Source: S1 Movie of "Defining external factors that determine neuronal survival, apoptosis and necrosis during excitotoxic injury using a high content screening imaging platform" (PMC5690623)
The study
The authors build an automated imaging and analysis assay that sorts cultured mouse cerebellar granule neurons into viable, apoptotic or necrotic after glutamate exposure, and test how conditions such as plating density, calcium and glucose affect the outcome.

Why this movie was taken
It shows one field of neurons seeded at 100,000 cells per well of a 96-well plate, the highest density tested, cultured for 7 days and then stimulated with glutamate (dose not given for this movie). A companion movie shows 50,000 cells per well. The signal is propidium iodide (PI), present in the medium throughout; it enters cells whose plasma membrane has ruptured. The frames are shown in a blue-to-magenta/red colour display that the paper does not explain. Single panel, 10x objective, one image per hour; the printed clock runs from 0 to 1200 min over 21 frames. No scale bar.

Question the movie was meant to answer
At this plating density, when and where in the field do neurons become PI-positive, and how is this distributed over space and time?

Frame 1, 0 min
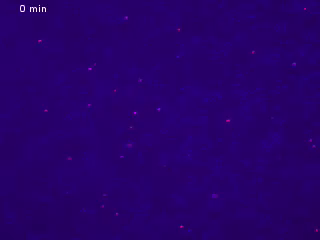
Nearly all the neurons in this field still hold their plasma membranes closed, so the culture starts largely viable and largely invisible. These are mouse cerebellar granule neurons, small and glutamate-responsive, packed at the highest density tested. After a week in culture such neurons typically carry functional NMDA receptors. Brief glutamate signals normally admit calcium that pumps and mitochondria then clear, at a cost in ATP. From other work, sustained glutamate overloads this system: calcium and sodium flood in, mitochondria depolarise, ATP falls, and the cell swells and ruptures, or survives the first insult and dies later by apoptosis.

PI reports the rupture. Intact membranes exclude it; once they fail, it binds nucleic acids and brightens, mainly in the nucleus. It cannot by itself separate primary necrosis from the late rupture of an apoptotic cell. The experiment asks when and where neurons cross that threshold, and whether crowded neighbours fail together.

At time zero, only about 25 to 30 nuclei are PI-positive, scattered singly or in occasional pairs with no front or large cluster. They are probably cells that died during culture or handling, since glutamate has had little time to act. They set the baseline for later death.

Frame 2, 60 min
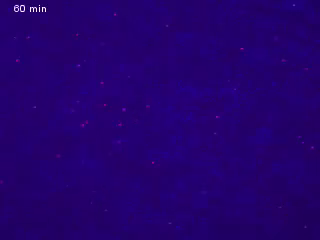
Most neurons still hold their membranes closed an hour into the recording, but a small new group has lost that barrier. Once the stage shift between frames is allowed for, most of the original PI-positive nuclei can be found again in the same arrangement. Roughly ten others appear where no signal was visible before, including a close pair left of centre and several single cells in the upper left. They are scattered, with no front spreading from cells that were already dead.

Many of the older nuclei have dimmed, so the total number of PI-positive cells rises only slightly. The dimming could reflect degrading DNA, detachment or a change in focus, and does not mean the membranes have resealed.

Glutamate receptors respond within seconds, so the intact majority has probably already taken up calcium. If so, pumps and mitochondria are still buffering the load. The few early failures may be neurons with less energy reserve or more receptors, though background death could also explain them.

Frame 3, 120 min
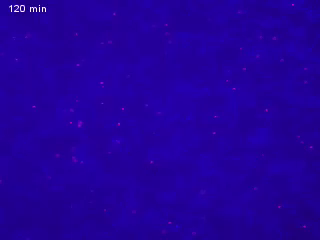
More neurons are losing their membrane barrier than in the first hour, although most of this crowded culture still excludes PI. Roughly 20 new PI-positive nuclei join those that persist in place, about twice the previous hour's gain. They appear widely, with looser groupings in the upper right and left of centre, and no front spreads from cells already dead. That scatter argues against simple neighbour-to-neighbour spread, though local release of glutamate from ruptured cells could still contribute.

The rise probably marks the weakest neurons exhausting their ATP: calcium and sodium pumps fall behind, water follows the ions, and the membrane fails. Primary necrosis fits this early timing better than late apoptotic rupture, but PI alone cannot settle it.

Several nuclei that were faint at 60 min are now distinct at the same positions. This weakens DNA loss or detachment as explanations for the earlier dimming; focus or display changes are likelier, and the brighter background is not evidence of death.

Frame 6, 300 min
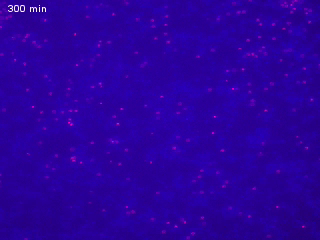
Neuronal death keeps accelerating: the PI-positive population more than triples, from about 55 to about 200 nuclei. Each hour adds more than the last, roughly 35, then 50, then 60, with no sudden break. That suits neurons whose buffering of the glutamate-driven calcium load gives out at widely different times. In cultured cortical neurons, too, calcium control fails after a delay that varies from cell to cell [PMC9313431]; here neither calcium nor mitochondria is measured. Many new nuclei first appear faint, then brighten in place over one to two hours, as expected if PI is still loading through a newly leaking membrane.

Failure is now uneven. PI-positive neurons crowd the upper right, with a tight group at that corner, and form looser groups on the left, while the lower corners stay sparse. Glutamate leaking from dead cells could be recruiting neighbours, which the earlier scatter did not suggest. Locally denser neurons would look the same, since PI leaves living cells unmarked, and no front advances. Early timing still favours necrosis, without excluding apoptosis.

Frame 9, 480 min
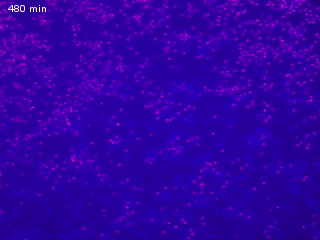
Membrane failure has turned from scattered loss into a regional collapse. PI-positive neurons triple again, from about 200 at 300 min to about 620, with hourly gains climbing from roughly 75 to 130 to 210. Both upper corners fill together, each holding a dense cluster by 420 min. By 480 min the dying zone has extended inward and downward, leaving the lower part of the field sparse. The boundary moves, but it is a slope rather than a line: PI-positive neurons thin out gradually toward the lower edge, with scattered early deaths well ahead.

Position in the culture therefore affects when a neuron fails. Ruptured neurons may release glutamate and potassium, pushing nearby cells already struggling with calcium past their ATP limit. A gradient in glutamate, cell density or oxygen could produce the same spread without signalling. Dark gaps inside the zone may hold survivors or no cells.

New nuclei look broader and fainter than older ones. Neurons that failed earlier also looked faint at first and then brightened, so this probably shows PI still loading and does not separate necrosis from apoptosis.

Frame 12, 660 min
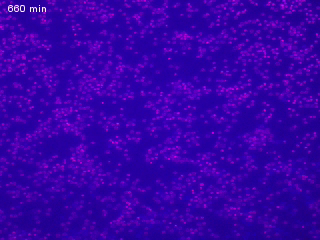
The collapse has now swept through most of the culture. About a third of the lower-half neurons that are PI-positive by 660 min had already failed by 480 min; the rest follow within three hours, taking the count there from about 190 to 500. New PI-positive nuclei fill in the centre and lower left by 540 min, then surge across the lower field by 600 min. By 660 min mainly the lower edge and right corner lag. The upper half adds about 135, more than half of them by 540 min, and then slows, probably because most of its vulnerable neurons are already dead.

Right of centre, a hazy patch at 480 min holds a few PI-positive nuclei at 540 min and a packed cluster by 660 min. The haze probably marks dense cells before they rupture, by weak dye binding or autofluorescence. Gaps that lack it stay dark while their surroundings die, so they are more likely cell-free spaces than refuges of survivors. New nuclei also appear in scattered patches ahead of the front, and neurons in one region still differ by hours. Individual tolerance superimposed on a graded stress, or diffusing glutamate, fits this better than strict contact spread.

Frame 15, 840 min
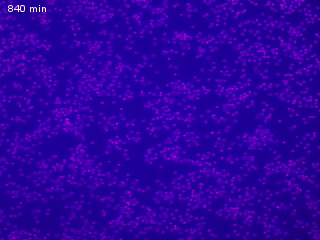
The wave of membrane failure has reached the last part of the field and is running out of intact neurons. By 720 min, PI-positive nuclei fill in along the lower edge and lower right, the areas that lagged at 660 min. The rest of the field then hardly changes, while the lowest strip goes on gaining a few nuclei an hour until 840 min. The total rises only from about 1,070 to 1,165 over the three hours, so the slowdown probably reflects exhaustion of vulnerable cells rather than rescue.

The haze between nuclei in the lower right keeps its contrast as the neurons there become PI-positive. It therefore marks where cells lie, alive or ruptured, and does not report viability. The large gaps without it stay dark, strengthening the view that they are cell-free, although PI cannot rule out a few survivors.

Dead neurons hold their positions, so their remains stay attached and no clearance is visible. Nuclei and background dim slightly together, so an illumination or display change is likelier than DNA loss, and membranes have not resealed.

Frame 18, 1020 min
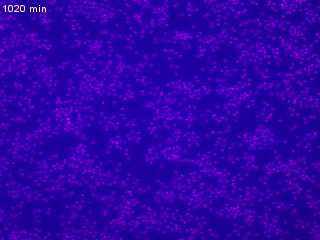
The culture has settled into an end state: the PI-positive neurons keep essentially the same pattern from 840 to 1020 min, with about 1,170 nuclei throughout, and I see no new cluster or further advance of the front. Nearly every neuron in this field that was going to rupture by now has probably already done so.

The plateau also bears on how they died. A large group of neurons dying slowly by apoptosis would be expected to add PI-positive nuclei as their membranes failed late, and no such second wave appears. That modestly favours the main collapse as the dominant death event, but apoptotic cells could have ruptured within it, or could still be intact and unseen.

The large gaps remain dark even though they border dead cells for hours, which again suits cell-free spaces better than resistant neurons. The nuclei stay in place and PI-positive, so neither detachment nor extensive DNA loss is evident. Nuclei and background brighten slightly together, probably a display change rather than more PI uptake.

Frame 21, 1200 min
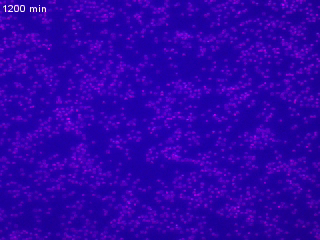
The neurons remain in the same end state through 1200 min: nuclei keep their positions and stay PI-positive, the same gaps stay dark, and no new cluster appears. Small brightness changes in single nuclei come and go between hours, so they do not show fresh rupture or clearance. The plateau has now lasted about six hours, which suggests the death programme has run out of susceptible cells. Without a stain for all nuclei, though, the surviving fraction cannot be measured.

The PI-positive nuclei persist as separate spots, so the DNA of these dead cells has not been extensively lost, and no phagocytic clearance is visible.

Over the whole recording, neurons at this density ruptured sparsely at first, in numbers that grew every hour, and then collapsed regionally from the upper field to the lower field, mostly between 360 and 720 min. That order fits progressive energy failure, possibly reinforced by local glutamate release, but a pre-existing gradient remains possible, and PI alone leaves the split between necrosis and late apoptosis unresolved.

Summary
Cerebellar granule neurons normally clear glutamate-driven calcium with pumps and mitochondria powered by ATP. When that buffering fails, ions and water enter and the membrane ruptures, letting PI reach the nucleic acids. This movie shows only the rupture; the upstream steps are known from other work.

At 0 min about 25 to 30 neurons were PI-positive, probably dead before glutamate could act. Losses were sparse and scattered at first but grew every hour, reaching about 90 PI-positive nuclei at 180 min, 200 at 300 min and 620 at 480 min, mainly in the upper field. The lower field followed mostly between 480 and 660 min, and its last edge by about 840 min. About 1,170 PI-positive nuclei then persisted to 1200 min, probably because few vulnerable neurons remained. Dead cells stayed in place. The order fits progressive energy failure, perhaps reinforced by glutamate from ruptured cells.

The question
Neurons become PI-positive at a smoothly accelerating rate, mostly between 360 and 720 min, with half of the final number reached shortly before 480 min. Early deaths are scattered (0 and 120 min). By 480 min, death is dense in the upper field and sparse below; by 840 min, it covers the field except for persistent gaps, unchanged at 1200 min. The uppermost neurons fail about four hours before the lowest, but the wave is ragged: neurons in one region still differ by hours, and patches fail ahead of it.

The movie answers when and where clearly, at one-hour resolution and for one field. It answers only partly what fraction died, because intact cells are not labelled. It does not show why the wave has a direction, or whether death was necrotic or late apoptotic.

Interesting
1. The death zone crosses the field over hours. A 10x field is typically about a millimetre wide, which free glutamate should cross in tens of minutes, so simple diffusion is probably not the limit. Beyond the regional gradient, immediate neighbours are only weakly matched in time of failure. That favours graded stress on neurons of varied tolerance over strict cell-to-cell recruitment, but does not exclude local release. The wave is clear, its cause uncertain. Test: add MK-801 or a glutamate-degrading enzyme at 300 min, image glutamate with iGluSnFR, and compare fields across the well.

2. A faint haze, mapped by 120 min, matches where PI-positive nuclei later lie, and the dark gaps lack it. It keeps its contrast after rupture, so it probably marks cell-rich areas, living or dead, making the gaps largely cell-free. Fairly sure. Test: label all nuclei with Hoechst and living cells with calcein.

3. In the companion movie at 50,000 cells per well, PI-positive nuclei rise slowly from about 35 at 0 min to about 100 at 1080 min and 170 at 2070 min, with no moving front. Halving the plating density thus goes with a far more than twofold drop in deaths, as expected if crowded neurons endanger one another or deplete shared oxygen or glucose. This is one field each, with no glutamate dose given, so confidence is moderate. Test: replicate wells across densities at a fixed glutamate dose, with medium exchange or extra glucose.

